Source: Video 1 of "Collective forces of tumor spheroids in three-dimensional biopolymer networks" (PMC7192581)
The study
The authors develop a way to measure the force that tumor spheroids collectively exert on a surrounding collagen gel, by tracking deformation of the gel in a single plane through the spheroid's equator and comparing it with simulations.

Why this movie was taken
Force measurements normally start 60 min after collagen polymerization is initiated, so anything earlier is not recorded. Here imaging began as soon as fibers became visible, about 30 min after initiation. The spheroid was grown from 4000 primary Luminal B breast cancer cells (human, patient-derived) and embedded in 1.2 mg/ml collagen. No drug treatment is mentioned. Left: confocal reflection images of collagen fibers at the equatorial plane, shown in blue-green false colour. Right: the same images in grey, overlaid with color-coded arrows giving the measured deformation field; no colour key is visible in the supplied frames. The clock at top left counts time since polymerization was initiated; the two supplied frames read 2h 35 min and 2h 34 min, so playback order is uncertain. Frame interval not stated. Scale bar 100 µm.

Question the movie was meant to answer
Does the collagen around the spheroid move during and after gel polymerization and, if so, when, where and in which direction?

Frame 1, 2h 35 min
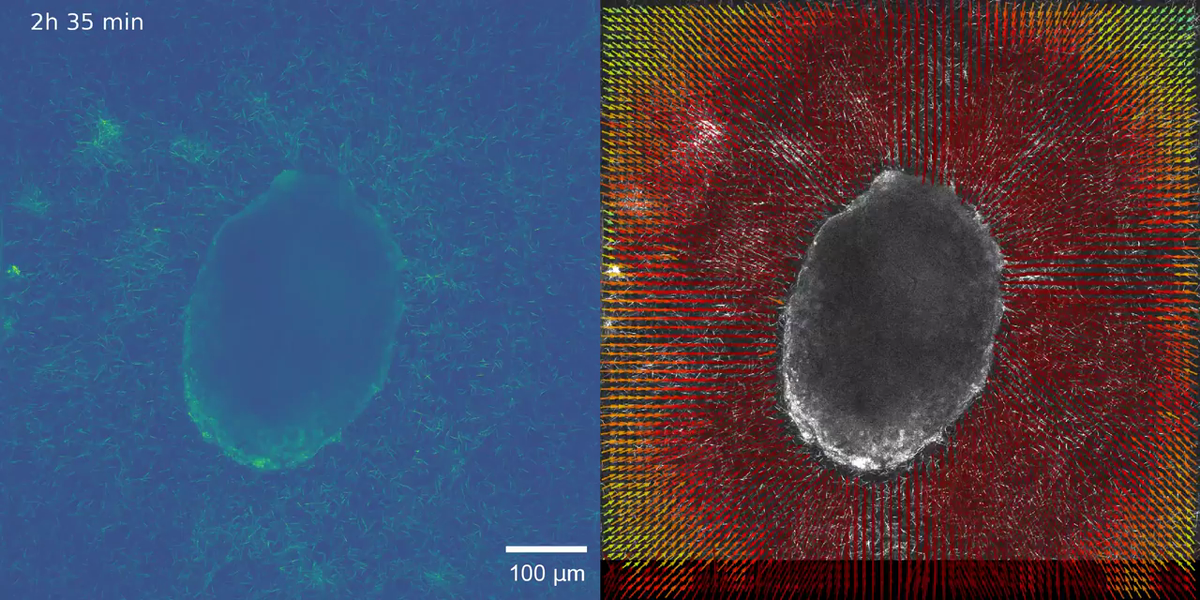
A spheroid grown from 4000 patient-derived Luminal B breast cancer cells sits in a young collagen network. In such aggregates, surface cells typically grip fibers through integrins and pull with actomyosin, while cell-cell adhesions combine their tractions into one collective load. Collagen carries that load far because its fibers stiffen and align under tension and buckle under compression. Contrast here comes from reflection by the fibers, so individual cells are not resolved. The experiment asks whether this pulling begins while the gel is still setting, before the usual 60 min starting point.

At 2h 35 min, well past that point, the collagen has already been drawn inward: deformation arrows converge on the spheroid from all sides, appear longest near it and shorten toward the corners, yet still reach the field's edge. The arrows along the lower edge lie over a strip with no image and cannot be trusted. Fibers point toward the spheroid beside its left flank and upper left shoulder, as expected under tension; above and to the right the radial look is partly produced by rows of arrows that leave narrow gaps. Convergence on the spheroid argues against simple drift and favors cell contraction, although settling of the gel or shrinkage of the spheroid could contribute. The boundary remains compact, with no clear invading strands, so pulling does not appear to require visible invasion. One frame shows accumulated displacement, not when it began or whether it continues.

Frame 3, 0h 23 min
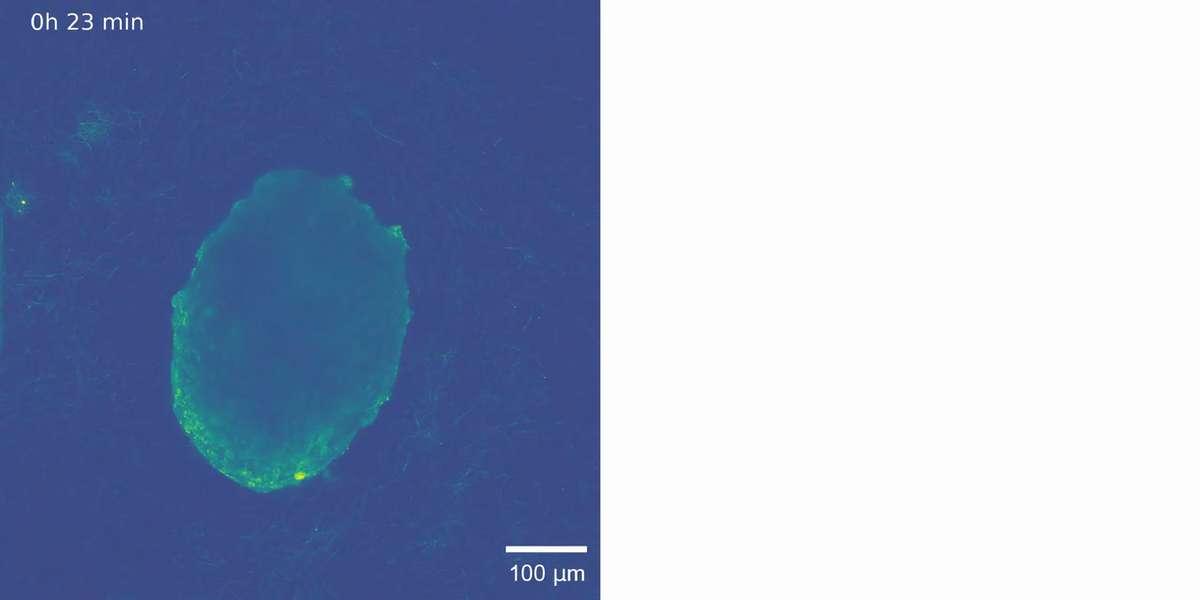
At 23 min the collagen is only beginning to assemble: thin, sparse fibers with no obvious radial order lie around the spheroid, so there is little connected network yet to carry force. Collagen monomers are probably still nucleating and extending into fibrils. The deformation panel is blank, meaning displacement has not been measured, not that it is zero.

This is the earlier state, so the 2h 35 min frame shows what follows. By then the fibers are denser, and the fiber cluster beyond the upper left margin lies roughly 20 µm closer to the spheroid. The spheroid itself is about 5% narrower and 6-7% shorter, a loss of about 12% of its cross-section, with a smoother edge. Surface cells probably attach to the setting fibers and pull them in while actomyosin tension compacts the aggregate, which strengthens the earlier suggestion that spheroid shrinkage contributes. A shift in focal plane could also change the outline. Two time points cannot show when inward motion began.

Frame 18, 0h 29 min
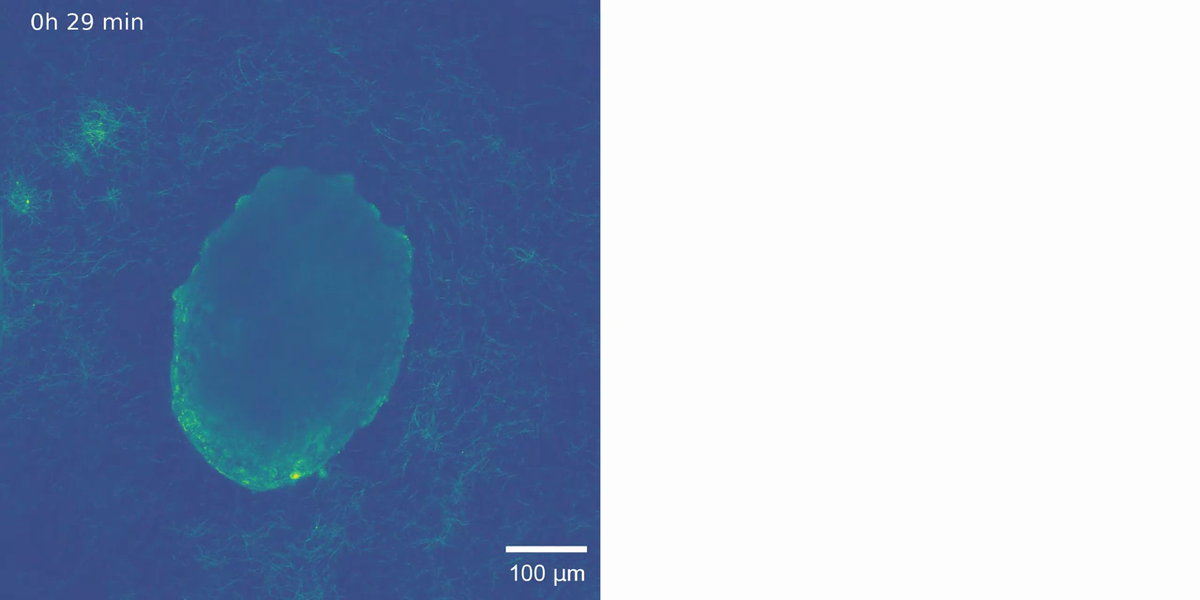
Collagen fibrils are lengthening, thickening and beginning to connect into a network, and the spheroid is still loose inside it. Between 23 and 29 min fibers brighten across the field, most visibly after 26 min, and two clusters to the upper left grow into star-like asters. Their fibers probably extend from shared nucleation sites, perhaps debris; warm, neutral collagen is known to self-assemble without cells.

The spheroid turns clockwise by a little over 1°, mostly before 27 min, and the nearest collagen is dragged round by only a fraction of that. Such slip suggests that few fibers yet bind the surface and that the half-set gel still flows; what drives the turn is not visible, but leftover flow or settling would do it.

The asters also shift about 6 µm toward the spheroid and fibers below approach by about 3 µm, whereas fibers above and to its right do not. Part of this is a drift shared by the whole field. Early cell traction could contribute, but flow in a weak gel fits this one-sided motion at least as well. The spheroid's overall size barely changes. Displacement is still unmeasured.

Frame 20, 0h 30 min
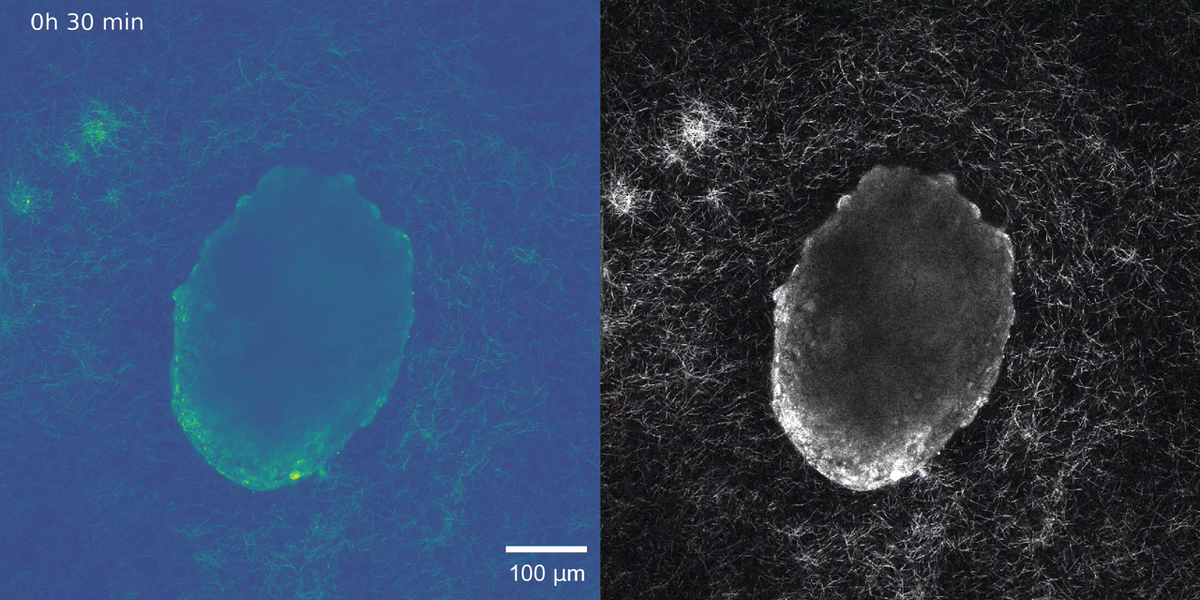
By 30 min the collagen has become a field-wide mesh of short, crossing fibers, dense enough to serve as landmarks for tracking, so deformation measurement can begin. Fiber contrast is clearly higher than at 29 min, but part of that step comes from the image encoding and the newly shown grey panel is contrast-stretched, so a sudden acceleration of assembly is not established.

The spheroid has nearly stopped turning, moving only about 0.1° over the last two minutes. The mesh has probably become connected enough, and attached in enough places, to anchor it.

No arrows appear yet, probably because this is the reference state, against which displacement is zero by definition. If so, the asters' earlier shift is left out of the later arrows.

Fibers above the spheroid run largely along its margin, with a narrow fiber-poor strip between, while those beyond the left flank already lean toward it. Fiber direction therefore varies around the surface before any tension is measured, so radial fibers alone do not prove pulling. Integrin attachment may already be starting where fibers touch the surface, but it cannot be seen here. The spheroid's size and position are essentially unchanged.

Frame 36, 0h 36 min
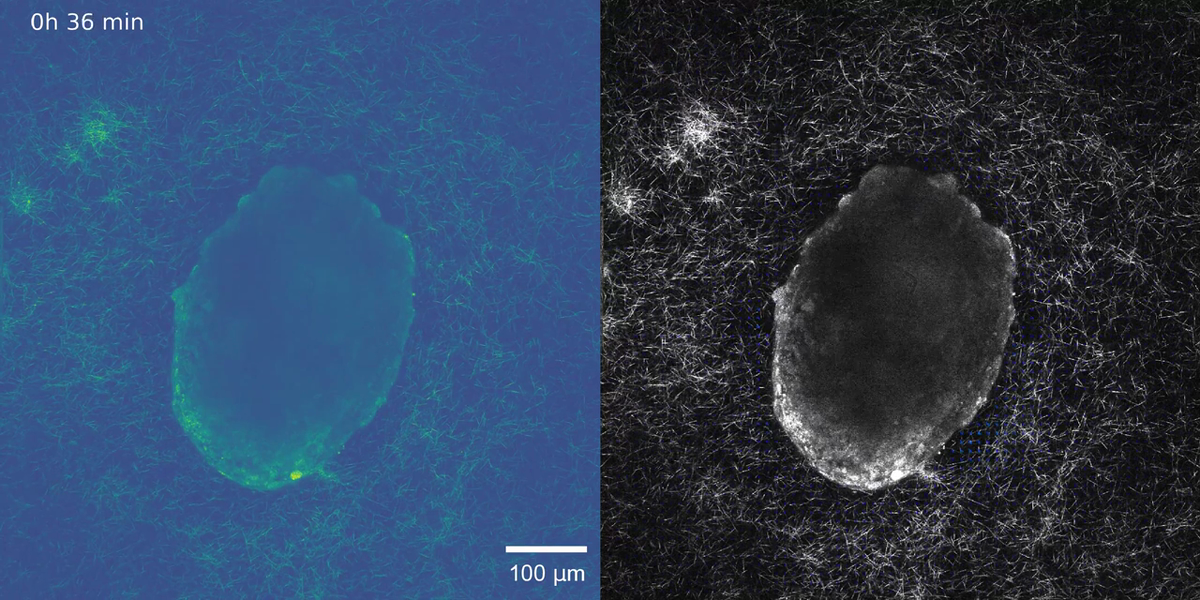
The spheroid has begun to draw the collagen inward. By 36 min fibers near its surface have moved about 1-2 µm toward it from every side, roughly 0.2 µm per minute, after a shared drift of the field is set aside. The lower right and right flanks lead and the lower left trails. The deformation arrows show only the largest of this motion, as faint marks beside the lower right flank from about 34 min and weaker ones along both flanks. The gradual start supports 30 min as the reference state.

The mesh is still gaining fibers. Surface cells have probably bound some of them and begun actomyosin pulling, and the young, soft network would yield to even small forces. The uneven onset could reflect uneven attachment or local gel weakness. One-sided flow cannot explain motion from all sides, though shrinkage of the setting gel remains possible.

The spheroid no longer turns and keeps its size and outline, so early gel motion does not require visible compaction. A small tuft of fibers fans out from its lower margin and was already there at 30 min; its early presence suggests assembly or adhesion at the surface rather than tension alone.

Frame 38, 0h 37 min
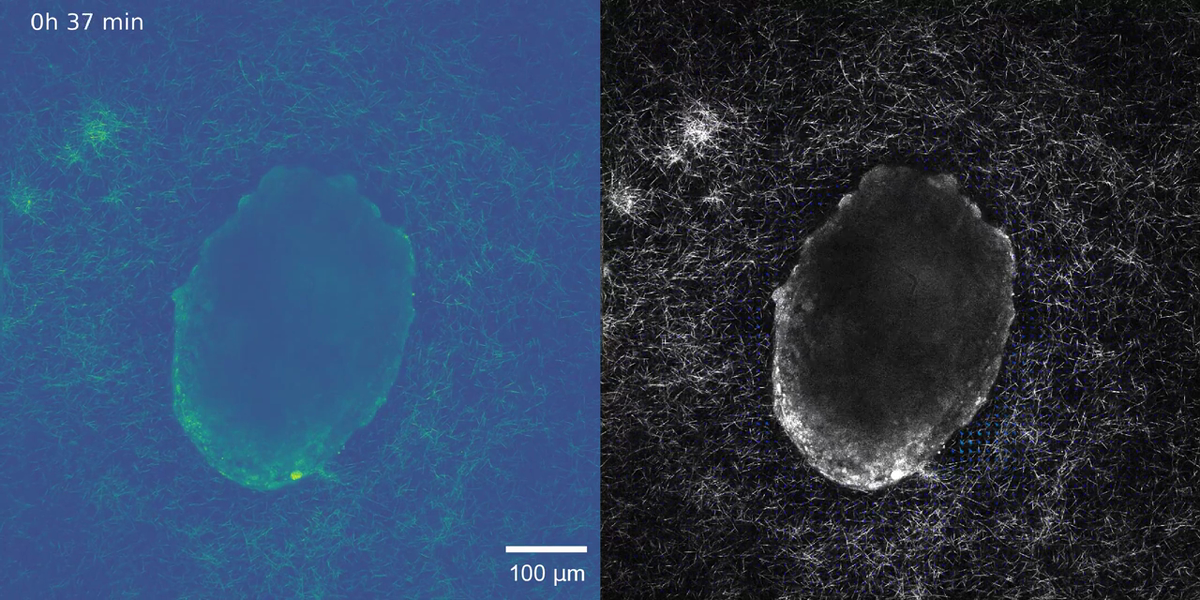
The spheroid keeps drawing collagen inward, adding only about 0.2 µm in this minute. The marks beside the lower right flank strengthen without jumping to a new site, while fainter ones become slightly more extensive along both flanks and below the spheroid. The fibers themselves, when followed between 36 and 38 min, approach by a similar half micrometer on all sides, so the lower right patch is where displacement is greatest, not the only place that moves.

A persistent, growing, inward pattern fits sustained pulling better than random tracking noise, and uniform stage drift or one-sided flow would not converge on the spheroid. Surface cells around most of the circumference are probably pulling on newly bound fibers. Gel shrinkage during setting is not excluded, because fibers are still being added. The spheroid's outline and the fiber tuft at its lower margin show no clear change.

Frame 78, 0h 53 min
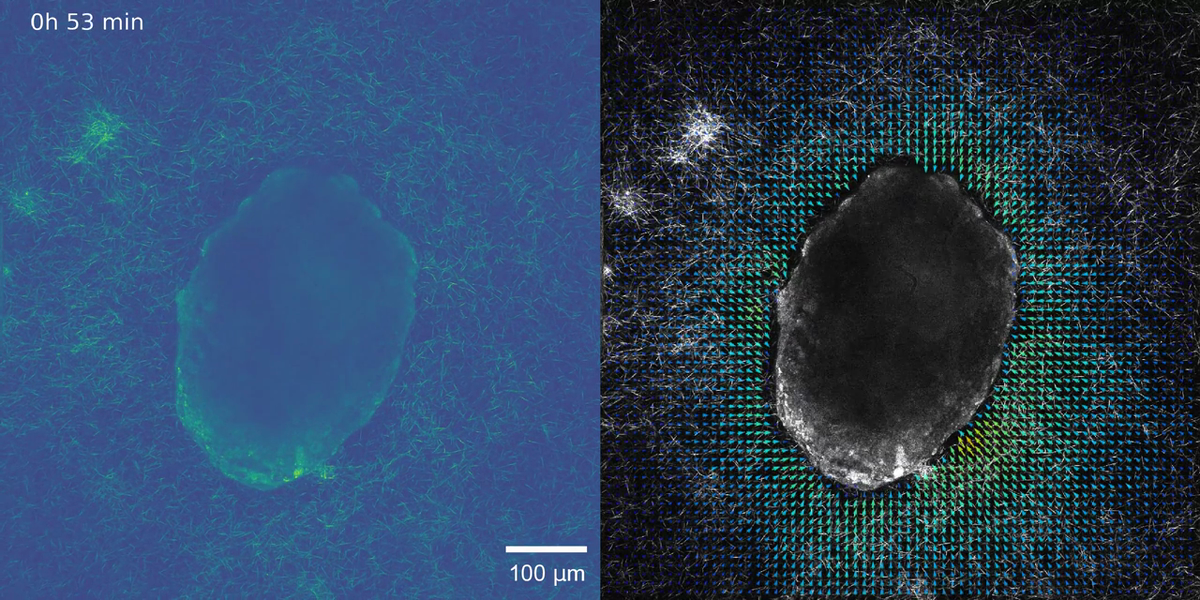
The spheroid is now drawing the collagen inward from all sides, well before the usual 60 min starting point. Fibers near the surface have moved 4-6 µm since 30 min, most beside the lower right flank, at a nearly constant 0.2 µm per minute. The arrows become readable beside that flank by about 40-42 min and surround the spheroid by 48 min as this motion grows large enough to display. By 53 min collagen 120-160 µm from the surface has also moved 3-5 µm.

The network finishes assembling visibly during this interval: fiber contrast rises until about 50 min and then levels off. Displacement continues at the same pace, which argues that it is not simply a by-product of gel setting. In other spheroids, blocking myosin or ROCK greatly reduces such inward motion [PMC4791242], so surface cells are probably pulling on integrin-bound fibers. Displacement alone does not give force while stiffness may still be changing.

The spheroid's lobed upper margin smooths, consistent with surface tightening. The aggregate begins to shrink at about 40 min, but by less than 1% in length, so its margin retreats only 1-2 µm and cannot account for most of the gel motion. The fiber tuft becomes more compact against the lower margin, as if reeled in.

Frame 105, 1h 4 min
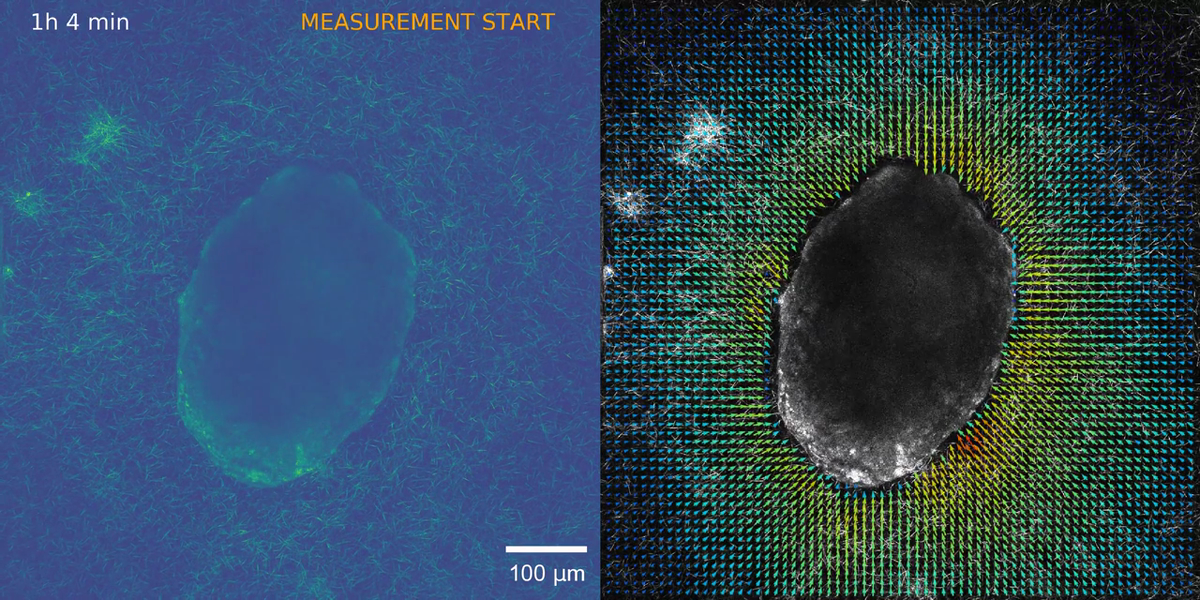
The spheroid keeps pulling collagen inward and is now loading more of its surroundings. Inward displacement grows steadily from 53 to 64 min, at slightly over 0.2 µm per minute near the surface, with no burst. It remains greatest beside the lower right flank, but the gel above and along the right flank gains as fast, so more surface cells are probably engaged. Motion also spreads outward and stays weakest toward the far upper right. Homogeneous gel shrinkage around the spheroid should displace distant collagen more, yet displacement falls with distance, which further favors forces acting at the spheroid.

Fiber contrast is level, so new growth is less likely to bias tracking. The spheroid shrinks only slightly while nearby collagen advances about twice as far as its margin retreats, suggesting that surface cells take up slack and draw fibers toward the margin. The fiber tuft below becomes less distinct.

The standard measurement begins at about 1 h without an obvious reset or change in pace. Contraction is therefore already under way, and a measurement referenced to this point would omit roughly 6 µm of earlier displacement near the surface.

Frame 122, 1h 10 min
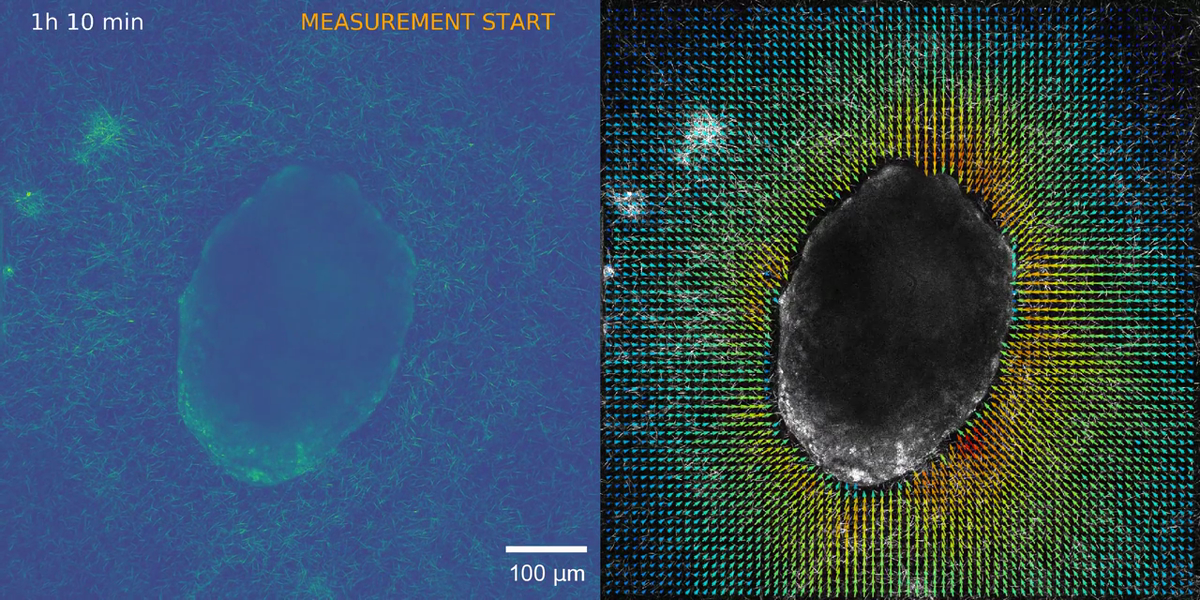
The spheroid keeps reeling in collagen without a break, and the strongly displaced zone becomes more continuous around its surface. From 64 to 70 min the largest gains lie above the upper right shoulder and along the right flank, where strong inward displacement spreads from separate patches into a nearly continuous band reaching the lower right flank, still among the strongest sites. The left flank and lower margin gain more modestly. More surface cells are probably gripping fibers there, or those already attached are still contracting; displacement alone cannot separate the two.

Reach differs by sector: displacement extends broadly below and to the lower right, but falls off steeply from the shoulder toward the far upper right. Uneven network connectivity or stiffness could explain this.

Along part of the right margin, displacement at the very edge stays small while collagen just outside advances. That could mean fibers are being packed toward a slowly retreating surface, although tracking there may partly follow the spheroid itself. Since 30 min the spheroid has shrunk by about 2% in length, so its margin has retreated roughly 3 µm against about 8 µm for the collagen nearby. No invading strands appear.

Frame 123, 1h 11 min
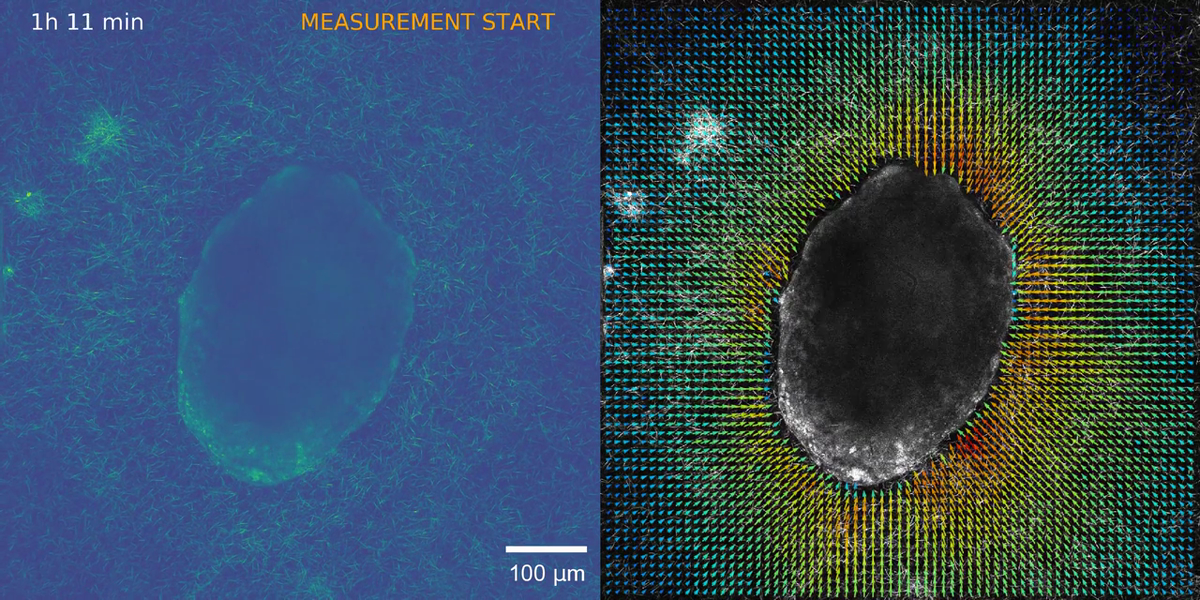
The spheroid keeps drawing collagen inward, and over this minute it adds only a slight increment to the same pattern. Inward displacement rises a little beside the lower right flank, above the upper right shoulder and on the left flank, with no new site, reversal or pause. Small gains at existing sites fit surface cells that are already attached and keep shortening their hold on the fibers, probably through sustained actomyosin tension, rather than a new group of cells engaging. The spheroid's outline does not visibly change.

The near-zero displacement at the very edge also occurs along the left margin, and on the right some of those edge arrows run along the surface rather than inward. Because it changes abruptly next to strongly moving collagen, and no bright band of packed fibers is visible there, I now think tracking of the spheroid surface or the fiber-poor gap explains it better than the fiber packing I suggested earlier.

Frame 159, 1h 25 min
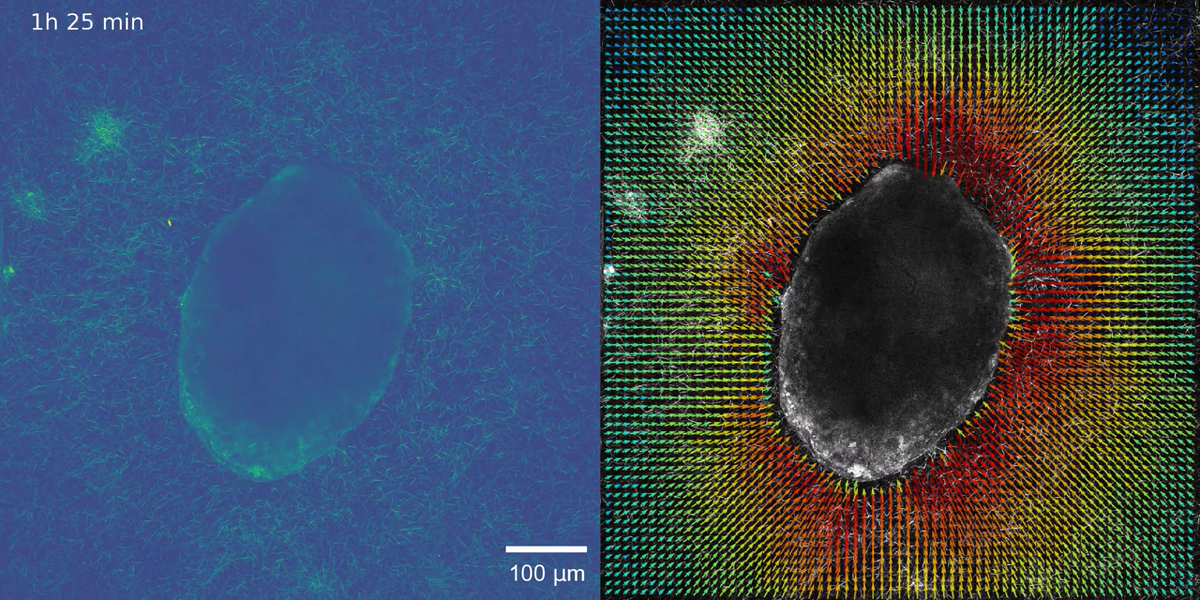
The spheroid keeps contracting the collagen and now loads it around almost its whole circumference. From 71 to 85 min inward displacement near the surface grows by almost 3 µm without an evident pause; strongly displaced patches above, along the right flank and below merge into a broad band, with a separate patch growing on the left flank. The gain is greatest at the upper right shoulder. The upper left shoulder and far upper right still lag. Displacement also rises out toward the field's edges, so the connected network is passing the pull farther.

The aggregate itself compacts over the same minutes, losing about 1.4% in length and nearly 3% of its cross-section. Its margin therefore retreats 2-3 µm, nearly as far as the collagen beside it advances. Surface and gel now move inward largely together, as expected if cells have taken up the slack and hold the fibers. Traction on the gel and tightening of the aggregate, both probably driven by actomyosin, can no longer be separated by displacement alone.

At the middle of the right flank a compact, branching cluster of fibers stands out just outside the margin. Its fibers point in several directions, and rows of arrows exaggerate their radial look, so it may mark local fiber crowding rather than alignment.

